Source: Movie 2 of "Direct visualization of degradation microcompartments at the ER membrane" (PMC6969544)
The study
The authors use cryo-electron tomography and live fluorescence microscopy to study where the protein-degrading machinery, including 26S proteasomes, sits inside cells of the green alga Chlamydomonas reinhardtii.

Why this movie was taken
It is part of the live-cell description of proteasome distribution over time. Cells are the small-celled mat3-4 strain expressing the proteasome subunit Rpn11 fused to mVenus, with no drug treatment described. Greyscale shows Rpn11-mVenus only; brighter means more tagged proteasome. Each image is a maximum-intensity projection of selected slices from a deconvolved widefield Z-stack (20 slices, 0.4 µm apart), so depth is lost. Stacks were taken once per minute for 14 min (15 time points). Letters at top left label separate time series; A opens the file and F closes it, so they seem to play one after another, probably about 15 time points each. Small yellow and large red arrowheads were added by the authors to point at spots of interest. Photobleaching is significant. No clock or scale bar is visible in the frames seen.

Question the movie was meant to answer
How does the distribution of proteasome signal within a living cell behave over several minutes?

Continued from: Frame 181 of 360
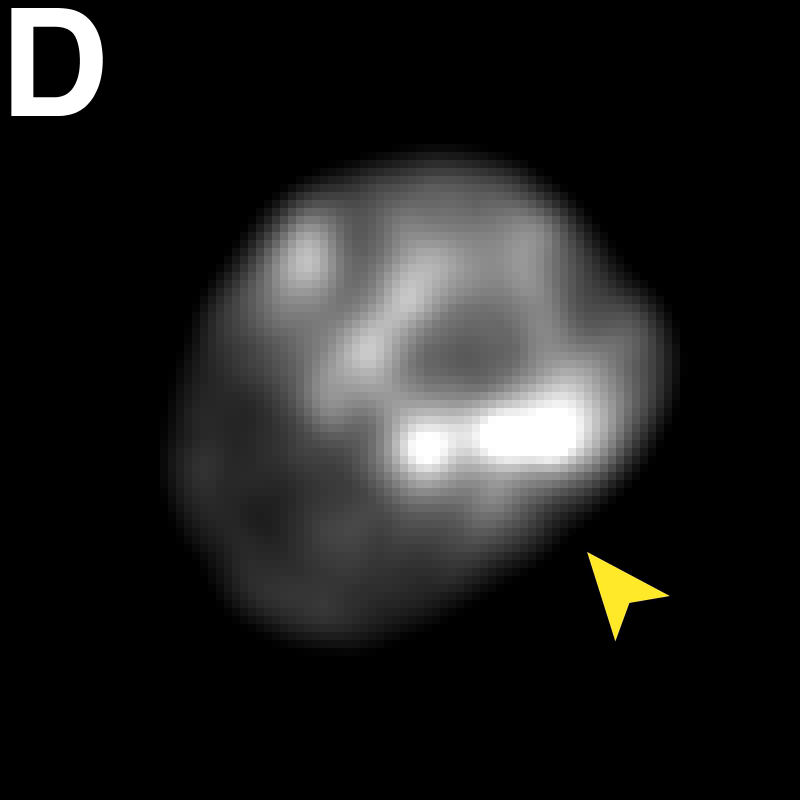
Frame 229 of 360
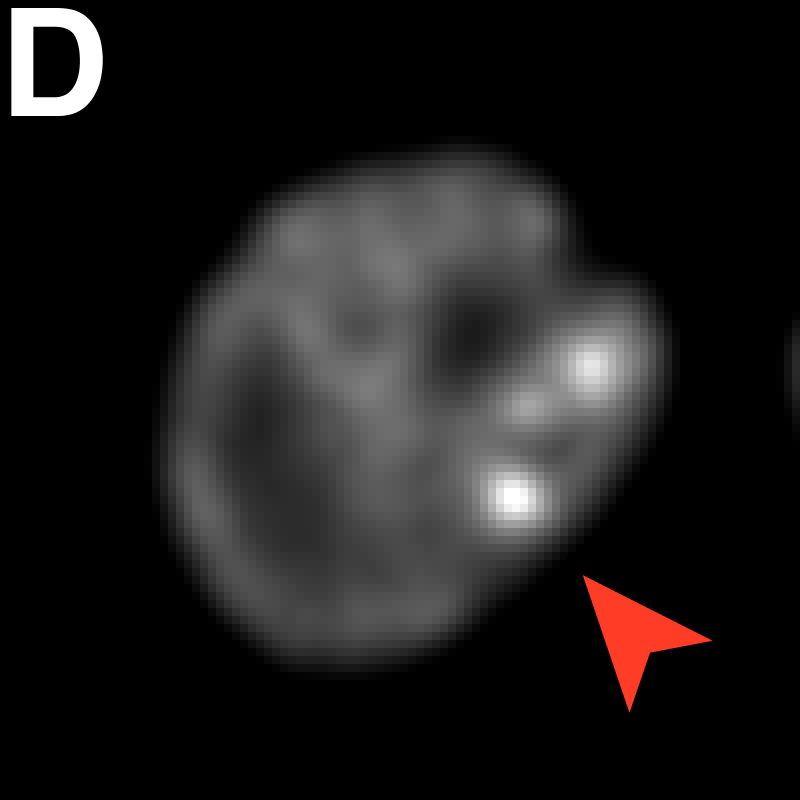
Two proteasome clusters pair and become one round focus over about twelve minutes, probably the fourth fusion in four cells. Within a minute or two the elongated body gives way to separate foci, including a new one at the cell edge. It may have divided, but a faint spot already lay there, so brightening or a change in depth is equally possible. The edge focus and the inner focus then close in until they touch at about five minutes, come apart again at six, and make contact once more at seven. They stay two-lobed to ten, become one body with a shoulder at eleven, and form a compact focus by twelve, brighter than either lobe just before. First contact was thus reversible or only apparent, whereas the later, longer contact ended in rounding, though only this time point shows the single round body.

The third cluster stays apart on the nuclear flank and ends beside a weaker spot, perhaps a fragment or a neighbour.

Nuclear enrichment largely fades by four minutes, partly reappears at six, then fades again. The opposite-edge focus brightens and the arrowed pair reopens at that same moment, so cell tilt or depth contributes here, weakening my imaging-light explanation. A neighbouring cell moves beside this one at two minutes, just before the outline and nucleus shift, and may have nudged it.

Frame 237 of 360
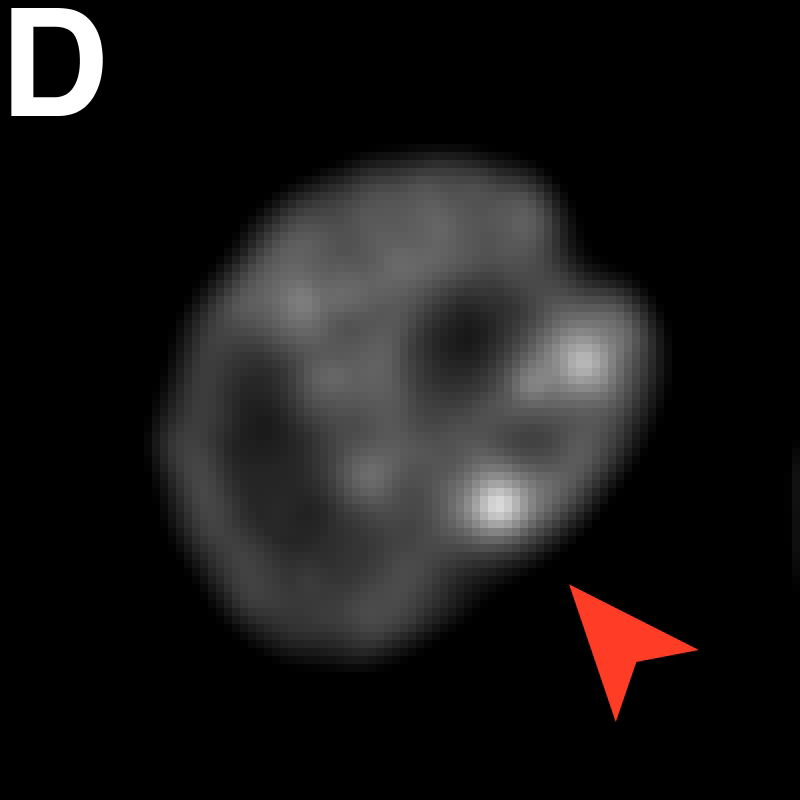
The merged proteasome focus remains one round body for two more minutes, to what is probably the end of this series. That removes my reservation that only one time point showed it single, and strengthens the case for fusion. It dims over both minutes, but the cluster on the nuclear flank and the cytosol dim too, so bleaching could account for much of the loss.

On the nuclear flank, the larger cluster and its weaker companion draw closer. Within one minute the gap between them fills and they form a streak; a minute later the companion is a shoulder on the larger cluster. This may be a second contact stage, or a fragment still connected to its parent, but blur or overlap in depth could also bridge them. They have not rounded into one.

A faint spot appears beside the chloroplast within the first minute and persists, while another at the cell edge is gone a minute after it appeared. Small concentrations may therefore form and disperse, or pass through depth. Nuclear enrichment does not return.

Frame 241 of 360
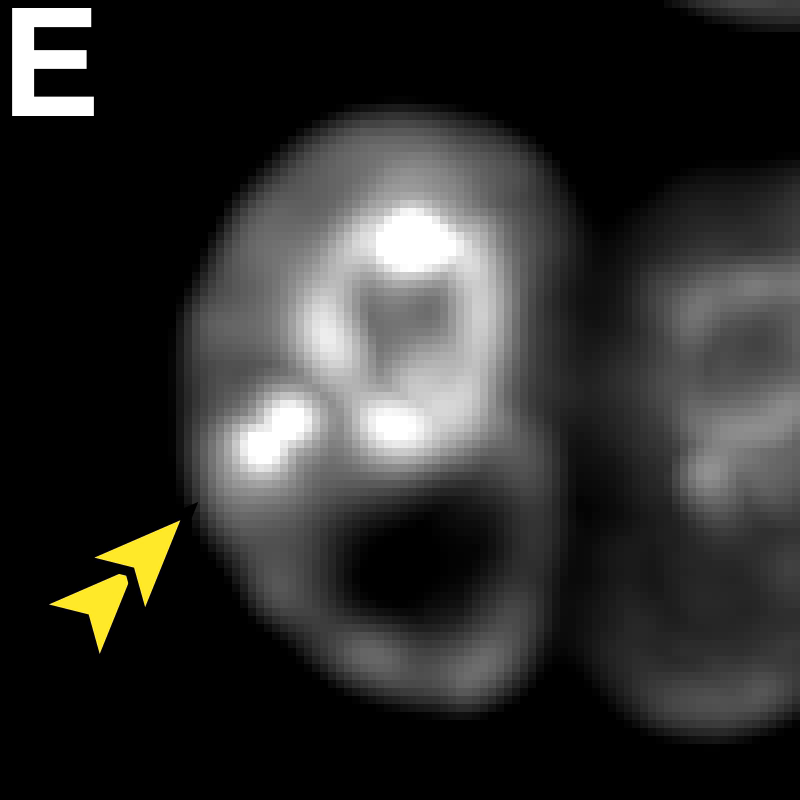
Series E opens on a fifth cell, so its strong nuclear signal is not a recovery of the enrichment lost in series D. Proteasomes form a nearly complete, uneven shell around a dimmer, angular core, again best read as nucleoplasm around a nucleolus. The shell is brightest at its two ends, one facing away from the dark, probably chloroplast-filled base and one bordering it. These patches could be nucleoplasmic concentrations or clusters on the envelope or adjoining ER.

The arrowed clusters lie in the cytosol just outside the nucleus and already touch, forming a two-lobed body with a slight waist. In earlier cells this stage usually preceded rounding, but in series D an elongated body gave way to separate foci, so fusion cannot be assumed; clipping could also hide a gap.

A neighbouring cell has a weaker nuclear ring and a focus beside it. If both rings fade together, tilting of one cell alone becomes a less likely cause.

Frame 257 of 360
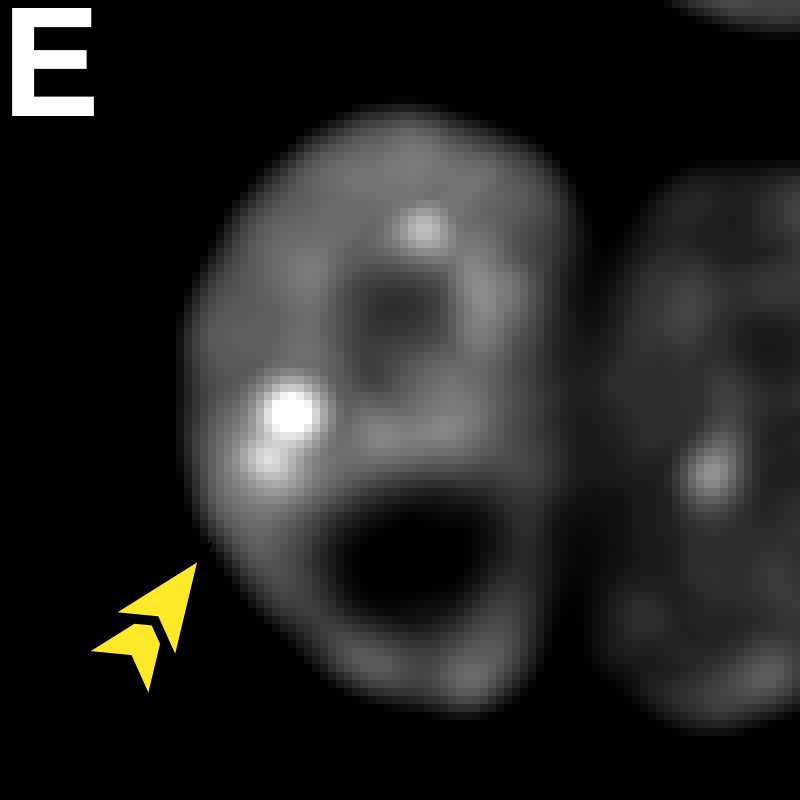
The touching proteasome clusters separate, then come back into contact unequally. Within a minute a gap opens between them, and both are bright and distinct at two minutes. By three minutes signal bridges them again as the outer cluster dims. By four, the inner one is intense and round, with its partner reduced to a shoulder. Proteasomes may be passing into the inner cluster, as in coarsening, but recruitment from the cytosol or opposite shifts in depth could do the same. Contact is thus reversible, or was initially only apparent, and full fusion has not occurred.

The nuclear shell fades progressively, losing more than 40% of its signal, and the neighbour's ring fades with it, making tilting of one cell an unlikely sole cause. The cytosol fades unevenly: it dims by about 30% toward the apex but roughly holds on the flank and in the neighbour. Uniform bleaching therefore does not suffice; light-triggered redistribution regains weight, although a shared focus shift remains possible.

The patch at the shell's far end shrinks to a compact, dimming focus that outlasts the shell, so it probably included a distinct cluster. The chloroplast-side patch spreads into a band and fades.

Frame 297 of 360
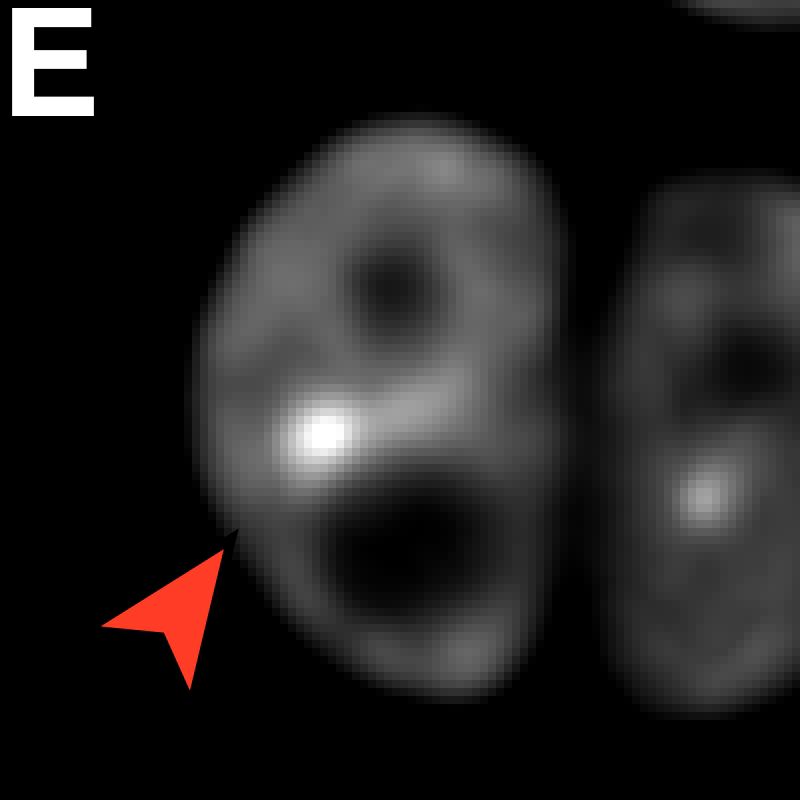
The two arrowed proteasome clusters probably fuse, the fifth such case in five cells. The outer shoulder is absorbed into one broad body within about a minute, but two lobes show again one to two minutes later, clearest when the body is dimmest, so union is not yet complete. A minute after that, at about eight minutes, it is one compact, bright body. It then stays single to the end of the series at fourteen minutes, with a weak skirt toward the cell edge at first and a rounder outline by twelve. Reversible contact thus ends in lasting union.

The rebrightening as the lobes unite is what pooling of their proteasomes would give, although a better focus could contribute; the cytosol does not brighten as strongly. A second dip follows a minute later, when both cell outlines change abruptly and the neighbouring cell's focus reappears after four minutes out of view. That dip is therefore probably a shift in depth, not loss of proteasomes. Neither nuclear shell returns when the neighbour's focus does, which favours real loss of nuclear enrichment, though the original plane may not have been restored.

The small focus at the far end of the former shell vanishes within about a minute. A chloroplast-side patch re-forms and finally stretches to the merged cluster, perhaps along ER or in cytosol squeezed between nucleus and chloroplast.

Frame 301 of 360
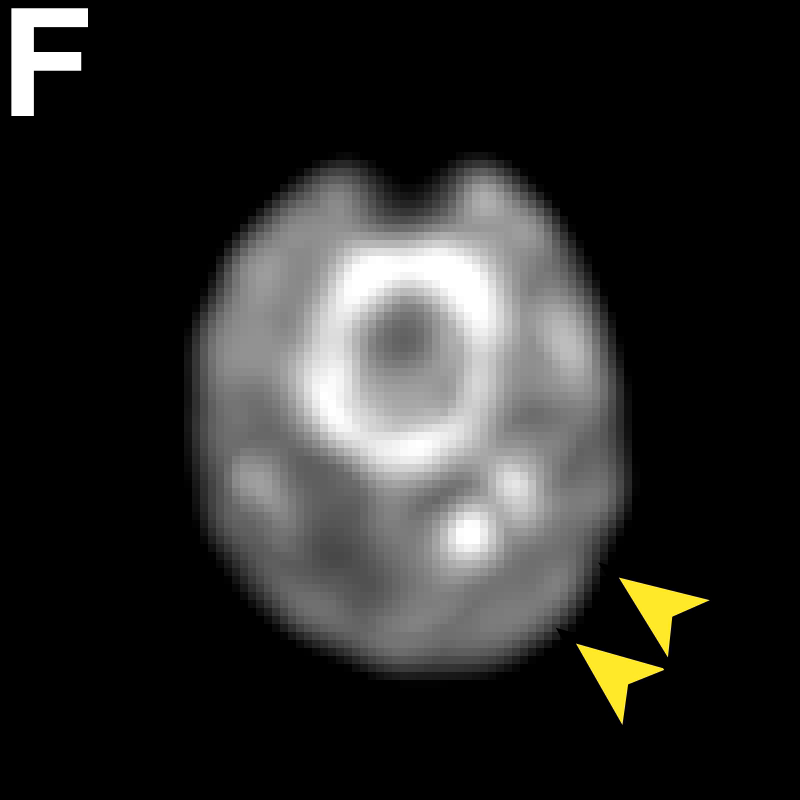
Series F opens on a sixth cell, so its strong nuclear ring is not a recovery of enrichment in series E. All six cells begin with proteasomes concentrated around the nucleus, so this is probably their usual state before repeated imaging.

Here the ring is complete, and it encloses a moderately bright interior with a smaller, darker, off-centre area that is probably the nucleolus. I had read such rings mainly as nucleoplasm around a nucleolus. This layered pattern suggests that much of the ring may instead be proteasomes at the nuclear envelope, consistent with their known tethering at pores, although projected haze could also fill the interior.

The two arrowed clusters lie in the cytosol on the basal side of the nucleus, unequal in brightness and separated by a narrow gap. Weaker patches sit near both flanks of the cell. The base excludes proteasomes less clearly than in other cells, probably because cytosol overlying the chloroplast is included in the projection. Whether the pair will approach or separate cannot yet be told.

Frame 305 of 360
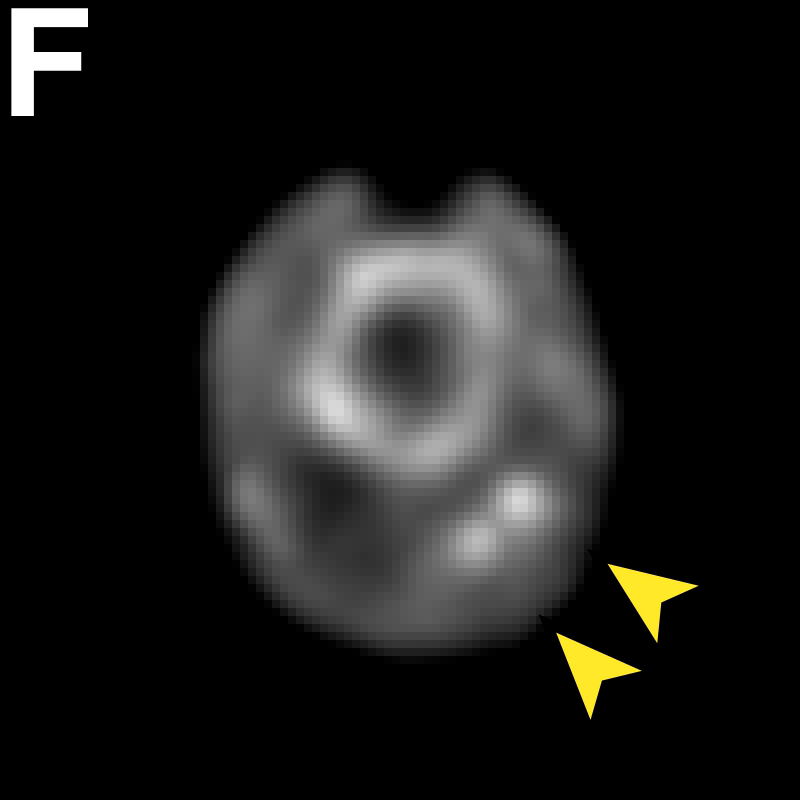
The two arrowed proteasome clusters stay separate over about one minute but exchange rank. The one nearer the base dims strongly, while its partner nearly holds its signal as the rest of the cell fades. Shared bleaching cannot explain that difference. Proteasomes may be shifting between the clusters or through the cytosol, or the pair may be tilting in depth. The clusters sit slightly closer, but this small change does not yet establish an approach.

The nuclear ring remains complete, fading roughly in step with the cytosol, although its clipped starting signal could hide a larger loss. So selective loss of nuclear enrichment is not yet evident here. The nuclear interior darkens more than its surroundings, and the basal region beside the nucleus also becomes darker, probably chloroplast. A small focus shift that removes haze would explain both. The layered pattern I noted is therefore weaker evidence for an envelope-bound ring, since the dark core now fills most of the interior.

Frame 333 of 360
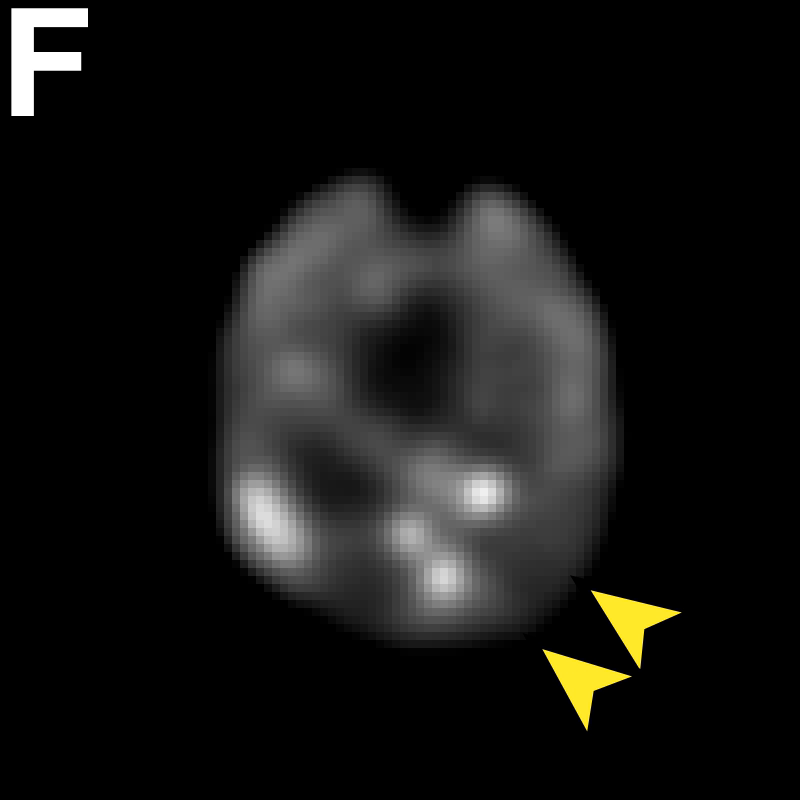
The two arrowed proteasome clusters do not fuse over these seven minutes, so the slight narrowing in my last note was not an approach. They separate within the first minute, and the one nearer the nucleus brightens for about three minutes before dimming. Within the last two minutes or so it moves inward. The basal cluster extends toward the nucleus by about five minutes, and by seven a distinct smaller focus lies almost against it. That could be budding, or a neighbour arriving or coming into focus.

The nuclear ring now fades selectively, mostly within the first three minutes, while the cytosol fades less. All six cells thus lose early enrichment, which fits an effect of repeated imaging, though export remains unproven. A patch on the ring outlasts it as a compact focus, then dims.

On the far basal flank, an elongated cluster brightens strongly over about four minutes and persists. Recruitment from the nuclear or cytosolic pool is plausible, but the apical notch shallows and returns, so changing tilt or focus may contribute.

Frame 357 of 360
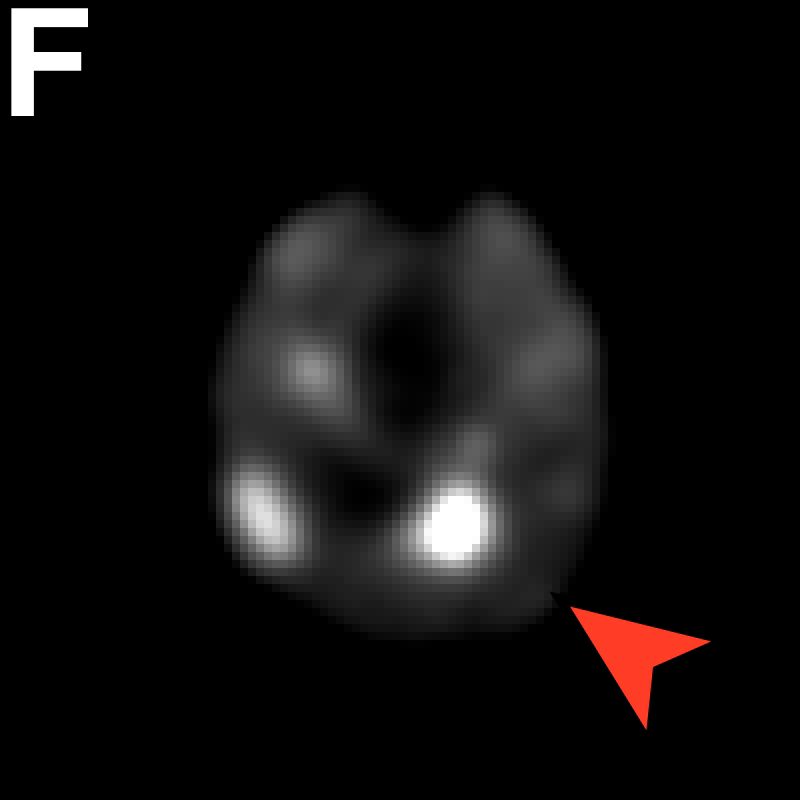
The proteasome clusters pull together into one assembly, probably the sixth fusion in six cells. Within about a minute, the three separate foci collapse into an irregular patch. This stays two-lobed for roughly three minutes, and near the end of that time the lobes pinch and a weak third shoulder shows, perhaps the small neighbouring focus not yet absorbed. Then it becomes a teardrop and, a minute later, one round body. Prolonged contact followed by quick rounding again fits a liquid-like cluster, although only this last time point shows it round.

The final focus is clipped and outshines either lobe, while the cytosol fades and the basal-flank cluster dims slightly. Clusters smaller than the resolution limit would add their signals on fusing, so recruitment is not required, though it or better focus could contribute.

Another compact focus, on the nucleus's far flank, brightens without visible fusion. Nuclear enrichment does not return.

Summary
In these *Chlamydomonas* cells, Rpn11-mVenus shows proteasomes in three pools: a nuclear shell around a dark core (probably nucleolus), a diffuse cytosolic pool, and compact cytosolic clusters. The clusters are candidate ER degradation centres, although neither ER nor degradation activity was labelled.

Six cells appear one after another, each for 14 minutes. In each, the arrowed clusters wander, change brightness independently, and probably fuse. They often stay paired as a two-lobed body for minutes, then round up within about one to three minutes. One body is present by about 9 minutes in A, 9 in B, 5 in C (round at 7), 12 in D, 8 in E and 13 in F (round at 14). Contact opens and closes first in A, D and E. No merged body clearly split again, although C's gains a lobe and a faint neighbouring spot at the end, and F's was seen round at only one time point.

Nuclear enrichment fades in all six cells, mostly within four minutes. Bleaching and focus changes limit brightness comparisons.

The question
The movie answers it partly. Proteasome distribution is dynamic: clusters persist for minutes but move, brighten, dim and combine. Fusion is the best reading of A (frames 1–57), B (77–117), C (121–177), D (181–237), E (241–297) and F (333–357). Merged bodies stay single for about 5–6 minutes in A, B and E and about 9 in C, which makes brief overlap in depth unlikely. Not every approach is final: clusters separate in B by frame 77, nearly merge and reopen in A (frames 25–33), touch and part in D (201–205), and reopen twice in E (by 249 and by 269).

The projection, one-minute sampling, bleaching and clipped signal leave proteasome flow unmeasured. The arrowed cells were probably chosen for these events, so six of six is not a fusion rate.

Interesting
1. Proteasomes lose nuclear enrichment early in all six cells, and in E the neighbour's ring fades too. This could be light-induced export or release from the envelope. In yeast, glucose starvation makes cytosolic proteasome condensates form from nuclear proteasomes, and the change reverses within minutes of refeeding (PMC11920827), so imaging stress could act similarly here. Recurrence: confident; cause: low confidence, as bleaching and focus contribute. Test: vary light dose, add a nuclear-envelope marker, and photoconvert nuclear proteasomes.

2. Paired clusters linger, then round quickly, and contact can reverse. Clusters may be liquid-like but held apart by separate membrane sheets or tethers until these join. In D the reopening coincides with a change of tilt or focus, so part of it may be apparent. Moderate confidence in the sequence, low in the mechanism. Test: fast volumetric imaging with an ER marker, and half-bleaching a cluster to measure internal mixing.

3. In F, a basal-flank cluster brightens over about four minutes without visible fusion and stays elongated to frame 357, while the arrowed cluster rounds. It may be spread along a membrane and recruiting proteasomes, or be several unresolved clusters. Low confidence; tilt or focus could contribute. Test: correlate light imaging with cryo-tomography, and track recruitment using photoactivated Rpn11 with Cdc48.

